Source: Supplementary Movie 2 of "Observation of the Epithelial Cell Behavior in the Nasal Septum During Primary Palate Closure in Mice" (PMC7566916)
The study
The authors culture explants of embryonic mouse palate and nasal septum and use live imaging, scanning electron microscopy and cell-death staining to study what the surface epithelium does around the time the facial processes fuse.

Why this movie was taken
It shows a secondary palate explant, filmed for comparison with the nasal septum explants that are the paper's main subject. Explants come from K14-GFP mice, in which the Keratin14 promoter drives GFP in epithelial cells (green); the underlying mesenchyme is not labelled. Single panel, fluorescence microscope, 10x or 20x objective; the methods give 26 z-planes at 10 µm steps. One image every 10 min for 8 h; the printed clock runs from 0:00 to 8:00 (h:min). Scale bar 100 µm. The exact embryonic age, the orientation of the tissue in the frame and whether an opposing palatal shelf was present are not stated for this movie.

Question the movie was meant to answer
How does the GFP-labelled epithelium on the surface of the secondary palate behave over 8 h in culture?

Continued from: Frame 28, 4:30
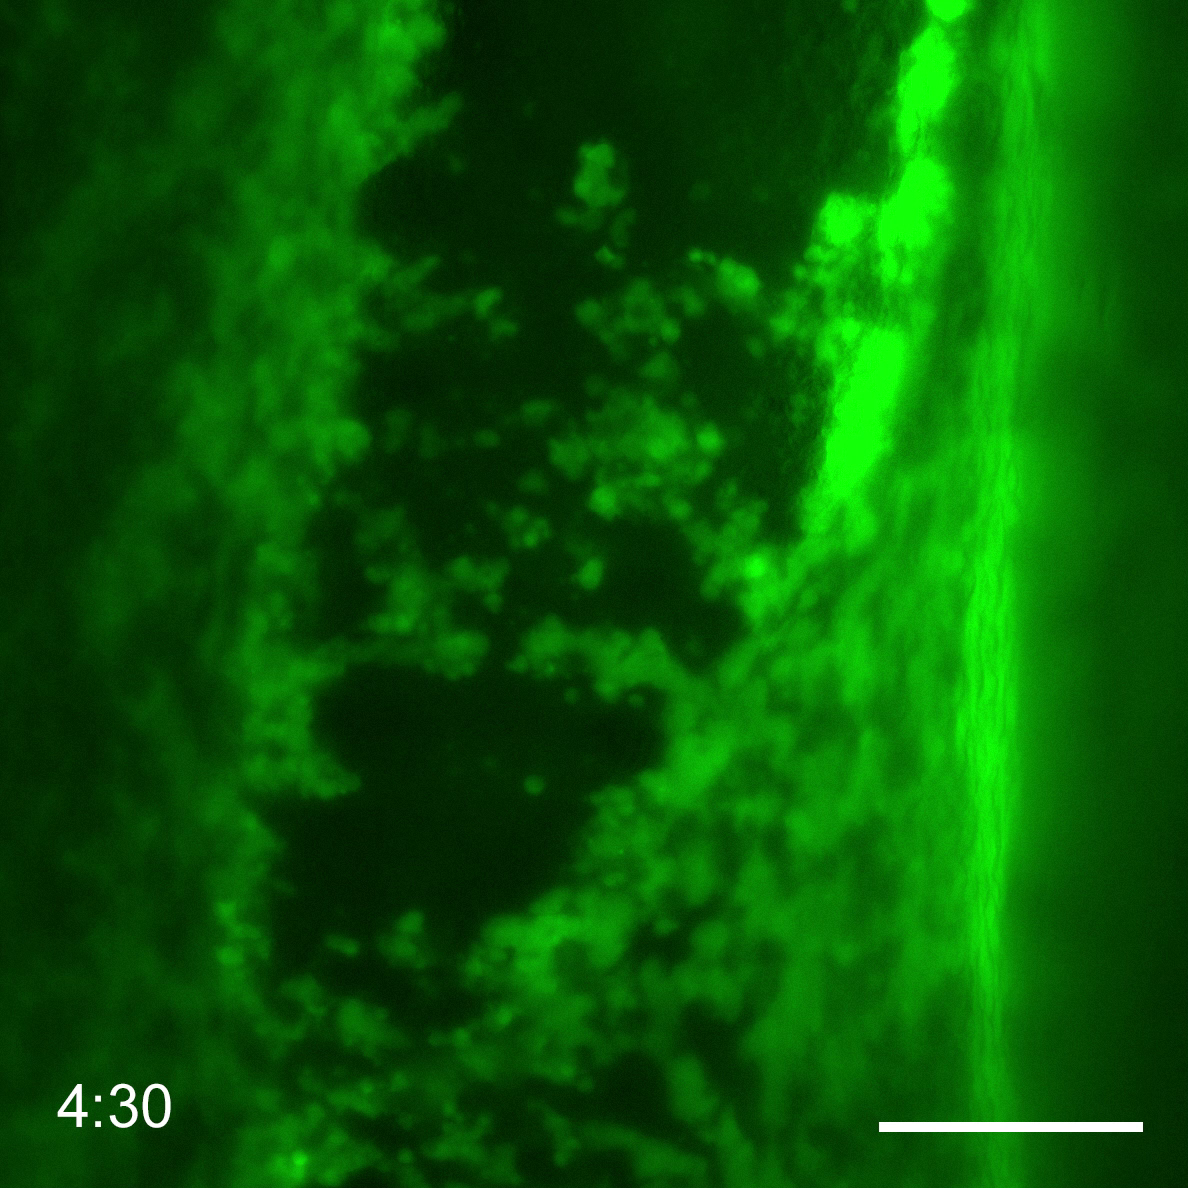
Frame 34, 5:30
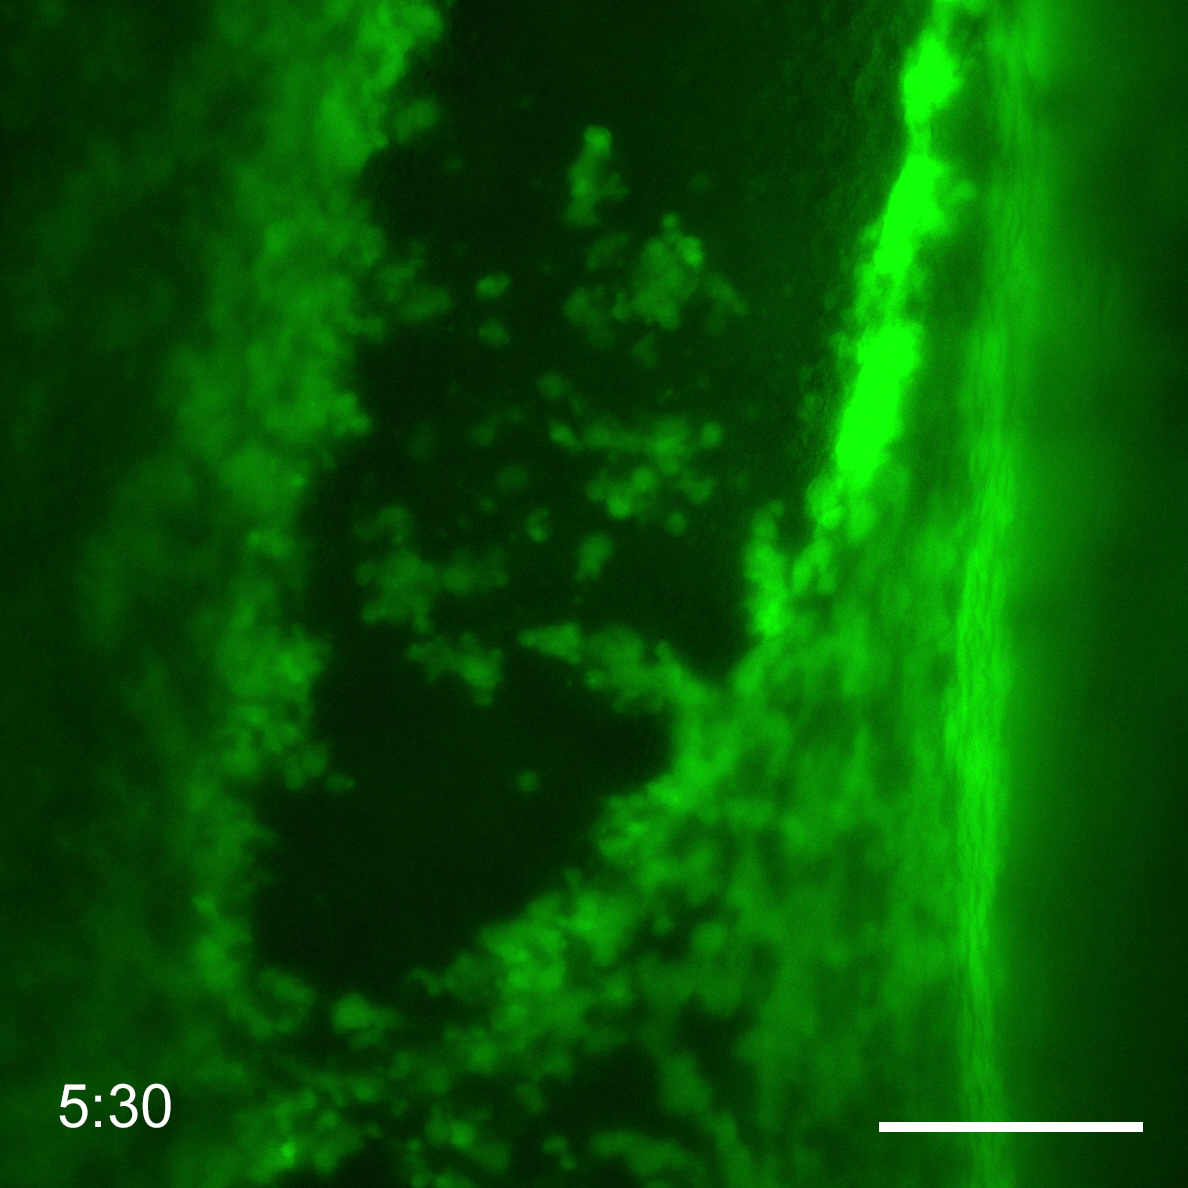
The links above the lower opening are failing, and each fragment pulls in toward whatever it still adheres to. The lacy K14-GFP cells beside the ridge lose contact with the stranded cluster around 5:00-5:10, then fold into the ridge, leaving a nearly straight, narrow edge by 5:20. The cluster goes the other way, moving about 20 µm from the ridge and joining its neighbour as one compact, rounded group. That opposite movement suggests release of a shared tension; the merger suggests these cells still adhere to one another, though cadherin contacts are only a guess.

The chain to the central clump also parts, and its cells bunch at the ridge tip by 5:00. Half of the bridging strand leaves the opposite sheet as an island, so the lower opening now connects with the gaps above. Below that opening, a sparse band of cells still joins the two sides, so separation is not complete. Spikes on the opposite sheet shorten or leave isolated bodies, favouring retraction remnants over protrusions. The marginal band remains continuous.

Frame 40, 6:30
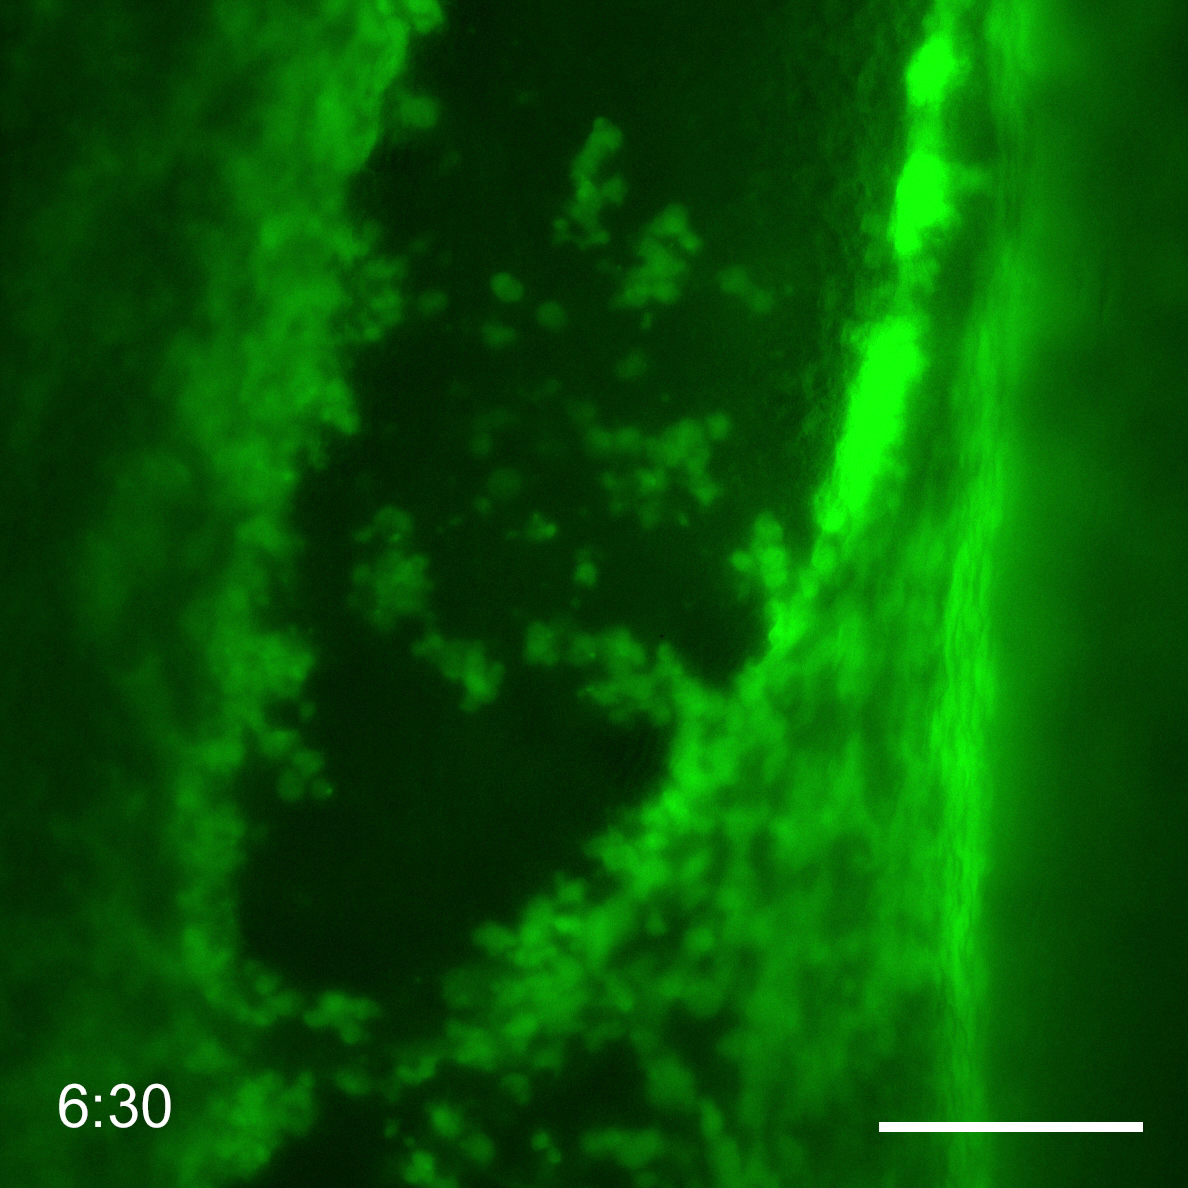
The epithelium has passed from fast tearing to slow settling: with most shared tension probably released, each K14-GFP fragment now contracts on its own. Islands in the gap pull in their arms while largely staying in place. One near the opposite sheet loses its side arm, and the upper central one condenses, leaving single rounded cells behind. This fits cell-cell adhesion outlasting grip on the tissue beneath. One isolated round body in the lower opening, nearly still for the previous hour, jumps about 20 µm toward the ridge-side sheet by 5:40 and touches its edge by 5:50, where it remains at 6:00. So abrupt a move after a long rest suggests loss of anchorage, followed by passive drift or a pull from an unseen strand, more than steady crawling.

The ridge hardly moves, but its dense segments draw apart as the link between them thins, and cells at its tip look rounder. The opposite sheet recedes up to about 10 µm. Sparse cells still cross below the lower opening, though a new gap there is weakening that bridge.

No free edge advances to re-cover the gap, as wound edges do in many other epithelia. The marginal band stays continuous but resumes moving inward, by about 5–7 µm along its lower part.

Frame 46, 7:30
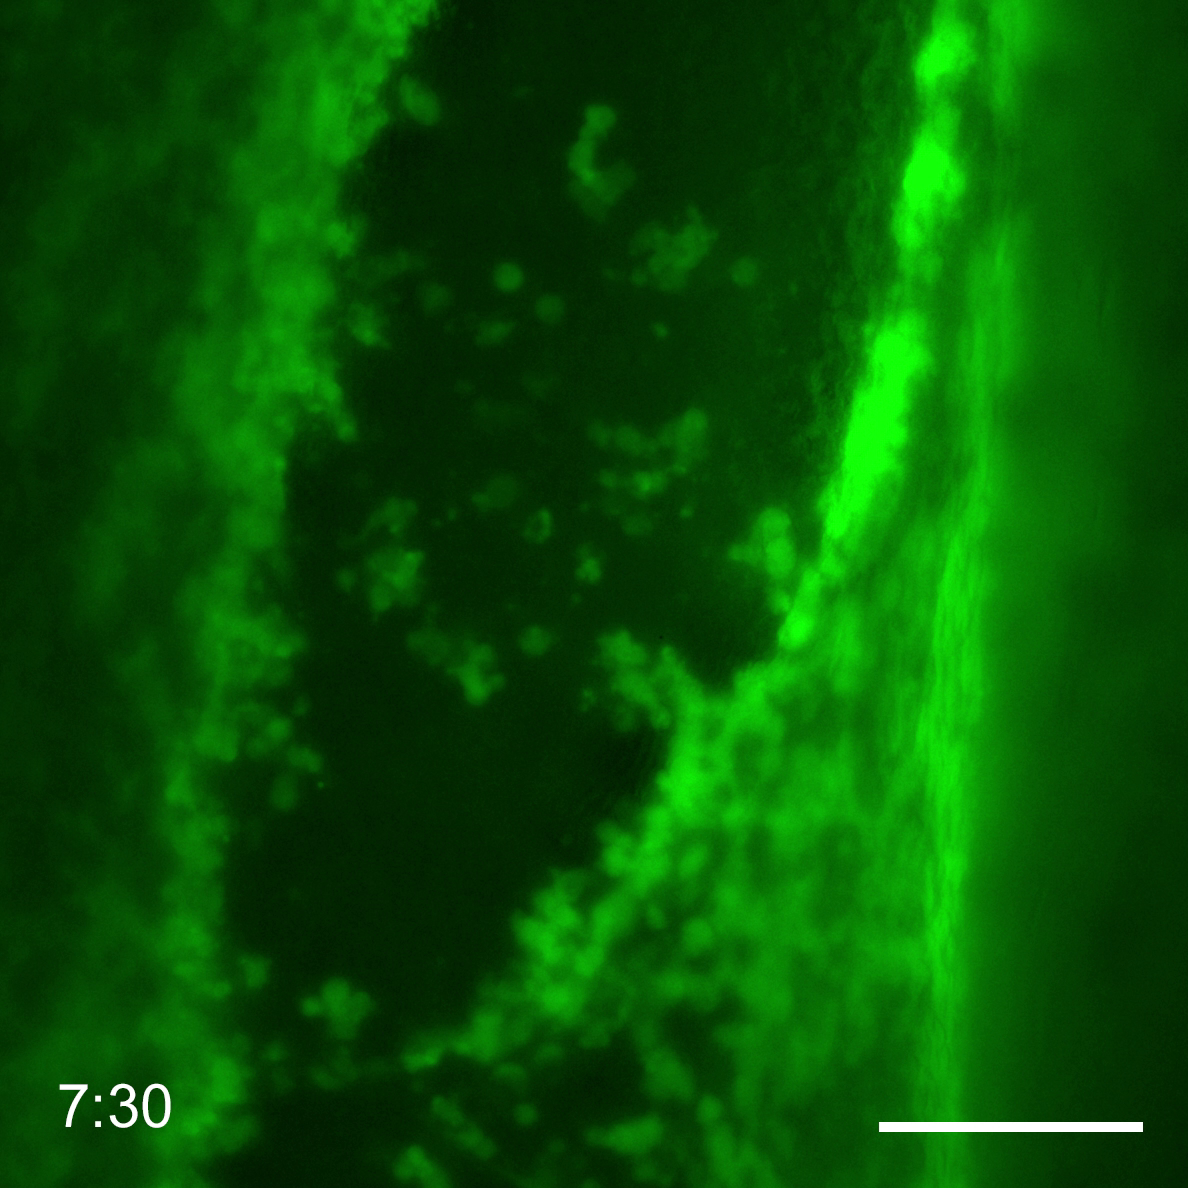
The epithelium is still settling slowly, and the weakest remaining attachments keep giving way. Below the lower opening, K14-GFP cells on the ridge side draw back about 15–20 µm, with the clearest step between 6:50 and 7:00. They leave the crossing bridge as a thin, dim strand. The opposite sheet retreats by a similar amount there, and the island between them loses its arm and rounds up by 7:30. Release of residual tension across a failing bridge explains these opposed movements better than stage drift.

The stump of the former bridging strand above the lower opening, still attached to the sheet below the ridge, comes apart between 6:30 and 6:50: its tip is left behind as one rounded body, and the rest bunches back against the sheet. The central clump stays where it is but becomes patchier and loses cells from its lower side. Elsewhere, islands shrink, probably through compaction, cell loss or focus change.

The lower margin moves inward by roughly 5–7 µm while nearby islands hardly shift. The sheet behind it therefore narrows slightly, which favours tissue contraction, although tilt remains possible. No free edge advances to re-cover the gap.

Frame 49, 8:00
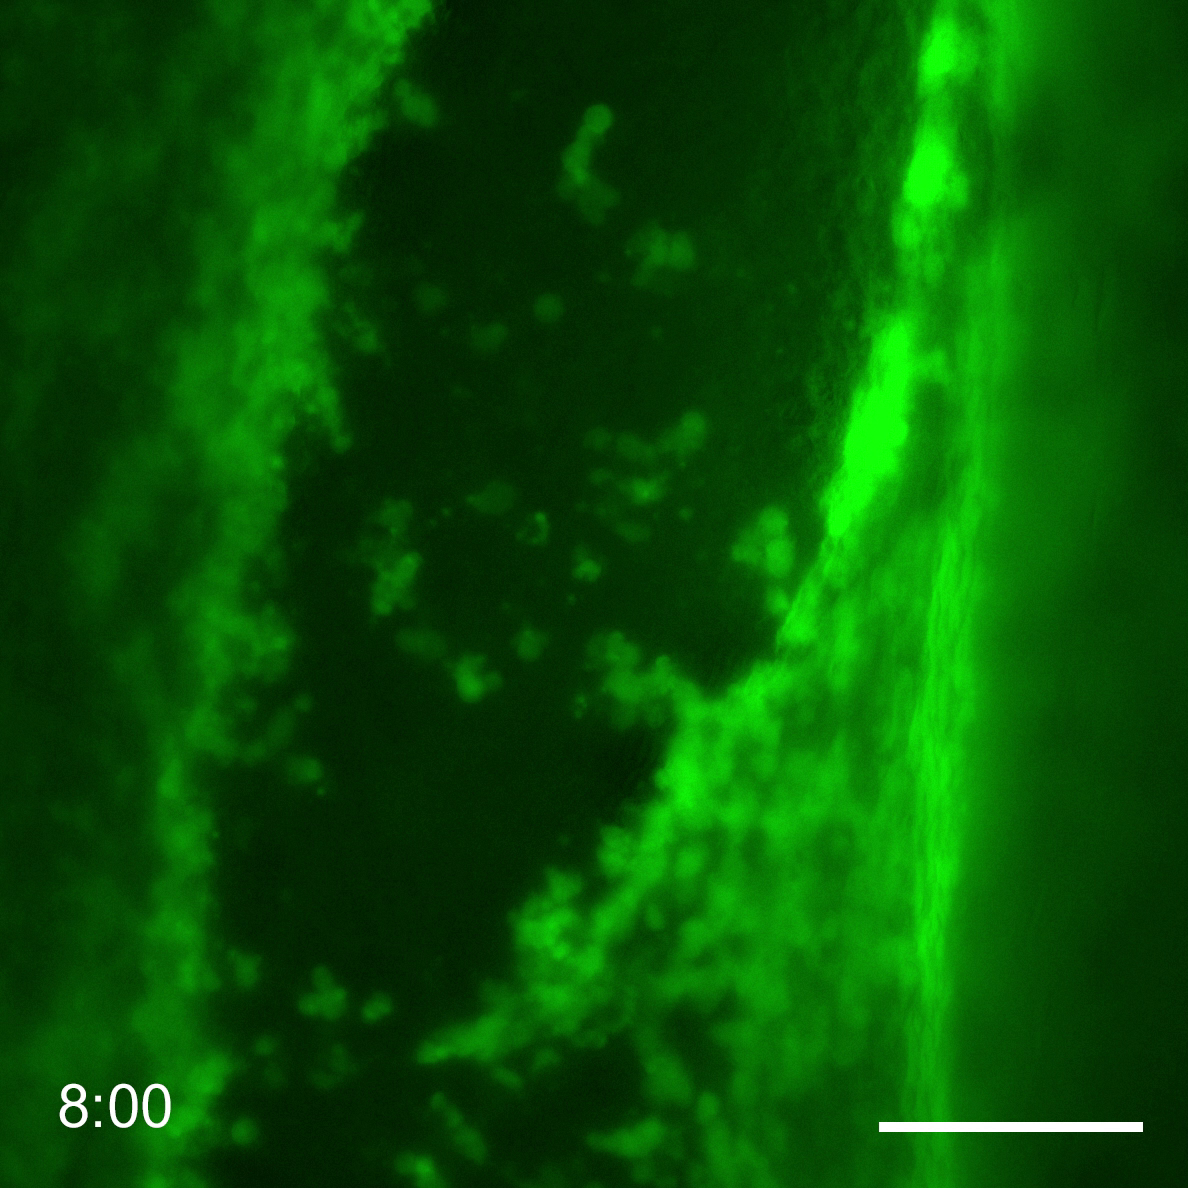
The epithelium ends the movie still fragmenting slowly, with its last visible bridge across the lower gap giving way. The thin strand fades and its stump ends in a tapered tip. The island beyond shifts about 5 µm toward the opposite sheet and drops a rounded cell, consistent with adhesion failing under residual tension.

Between 7:40 and 7:50, two isolated K14-GFP bodies vanish beside the upper central island, which itself shrinks into a few rounded cells. A nearby body persists, so focus change alone is unlikely; detachment, or lysis releasing GFP, would fit, but neither is shown. The ridge's lower neck thins.

The lower margin moves inward about 4 µm more while the torn edge stays nearly put, consistent with tissue contraction, although tilt remains possible. Over 8 h, this surface covering tore, retracted and clustered without re-covering the gap. The pattern resembles the clearing reported on the medial edge of unpaired shelves, where the boundary retreats and some stragglers left inside lose their GFP signal (PMC6562562). That makes normal palatal epithelial removal a plausible reading, but this movie cannot exclude damage in culture.

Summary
The palate's epithelium is a sheet held together by cell-cell contacts and anchored to unlabelled mesenchyme. Here the K14-GFP covering broke down while its marginal band stayed continuous. At 0:00 it was extensive but uneven. By 1:50, interior cells had rounded and gathered into clumps, opening bare-looking gaps. Between about 1:00 and 3:30 the marginal sheet shortened by roughly 15% along its length, its two ends sliding toward each other. From about 2:30 to 5:30, the sheet parted along a line roughly parallel to the margin. One side thickened into a dense ridge, the opposite sheet slid away over the whole movie (up to about 60 µm at its lower part), and connecting strands thinned and broke, sometimes within 10 min. The gap opened fastest from about 3:00 to 4:00. Converging and opposed movements show a deforming sheet, not drift alone, and suggest contraction with failing adhesion. After 5:30 the pace slowed: islands compacted, left single rounded cells and sometimes lost bodies, and the last visible bridge across the lower gap failed by 8:00. The gap was then about 150–200 µm across at its wider levels. The margin ended roughly 20–30 µm inward, from tissue contraction, tilt, drift or a mixture. No edge advanced to re-cover the gap.

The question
The movie answers this partly. It shows clearly that the surface epithelium rounds up, clusters, tears and retracts, leaving scattered islands (1:50, 4:30, 6:30, 8:00), and that the marginal band persists. Retraction and compaction account for most of the visible clearing; a few bodies disappear. It does not show why. In unpaired shelves of this mouse line, gaps open and mesenchyme is exposed on the medial edge but not the oral surface, the boundary retreats as a mass, and a ROCK inhibitor reduces the exposure (PMC6562562). The resemblance makes programmed, contractility-dependent removal the leading reading. It is not proof: GFP cannot separate removal from culture damage, detachment from lysis, or passive recoil from active migration, and no death marker is present. Dim areas could also retain unlabelled epithelium, and the tissue's orientation, age and the presence of an opposing shelf are unknown.

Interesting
First, the torn edges never re-cover the gap, unlike many epithelial wounds. The epithelium may be in a removal state, the exposed surface may not support migration, or the medium may lack something needed for regrowth, a limitation raised for unpaired shelf cultures (PMC6562562). I am confident of the absence over 8 h, not of the cause. Scratching palates of different ages, in different media, and staining laminin would help.

Second, islands compact and round up while largely staying in place, suggesting that cell-cell adhesion outlasts grip on the tissue beneath. Confidence is moderate. In the palatal seam, epithelial trails and islands need actomyosin contractility to hold together and migrate (PMC9188751). E-cadherin and integrin staining, with myosin inhibition, could separate these contributions here; cleaved caspase-3 and a dye for membrane rupture would identify dying cells.

Third, the tear runs roughly parallel to an intact margin whose streaks, fairly straight at 0:00, look finely wavy from about 1:50. The waviness appears while the marginal sheet shortens lengthwise, as expected if the band buckles under that shortening. Confidence is moderate for the shortening and low for buckling, because focus changes could reveal existing waviness. Laser cuts along and across the band, with a membrane reporter, would test this.

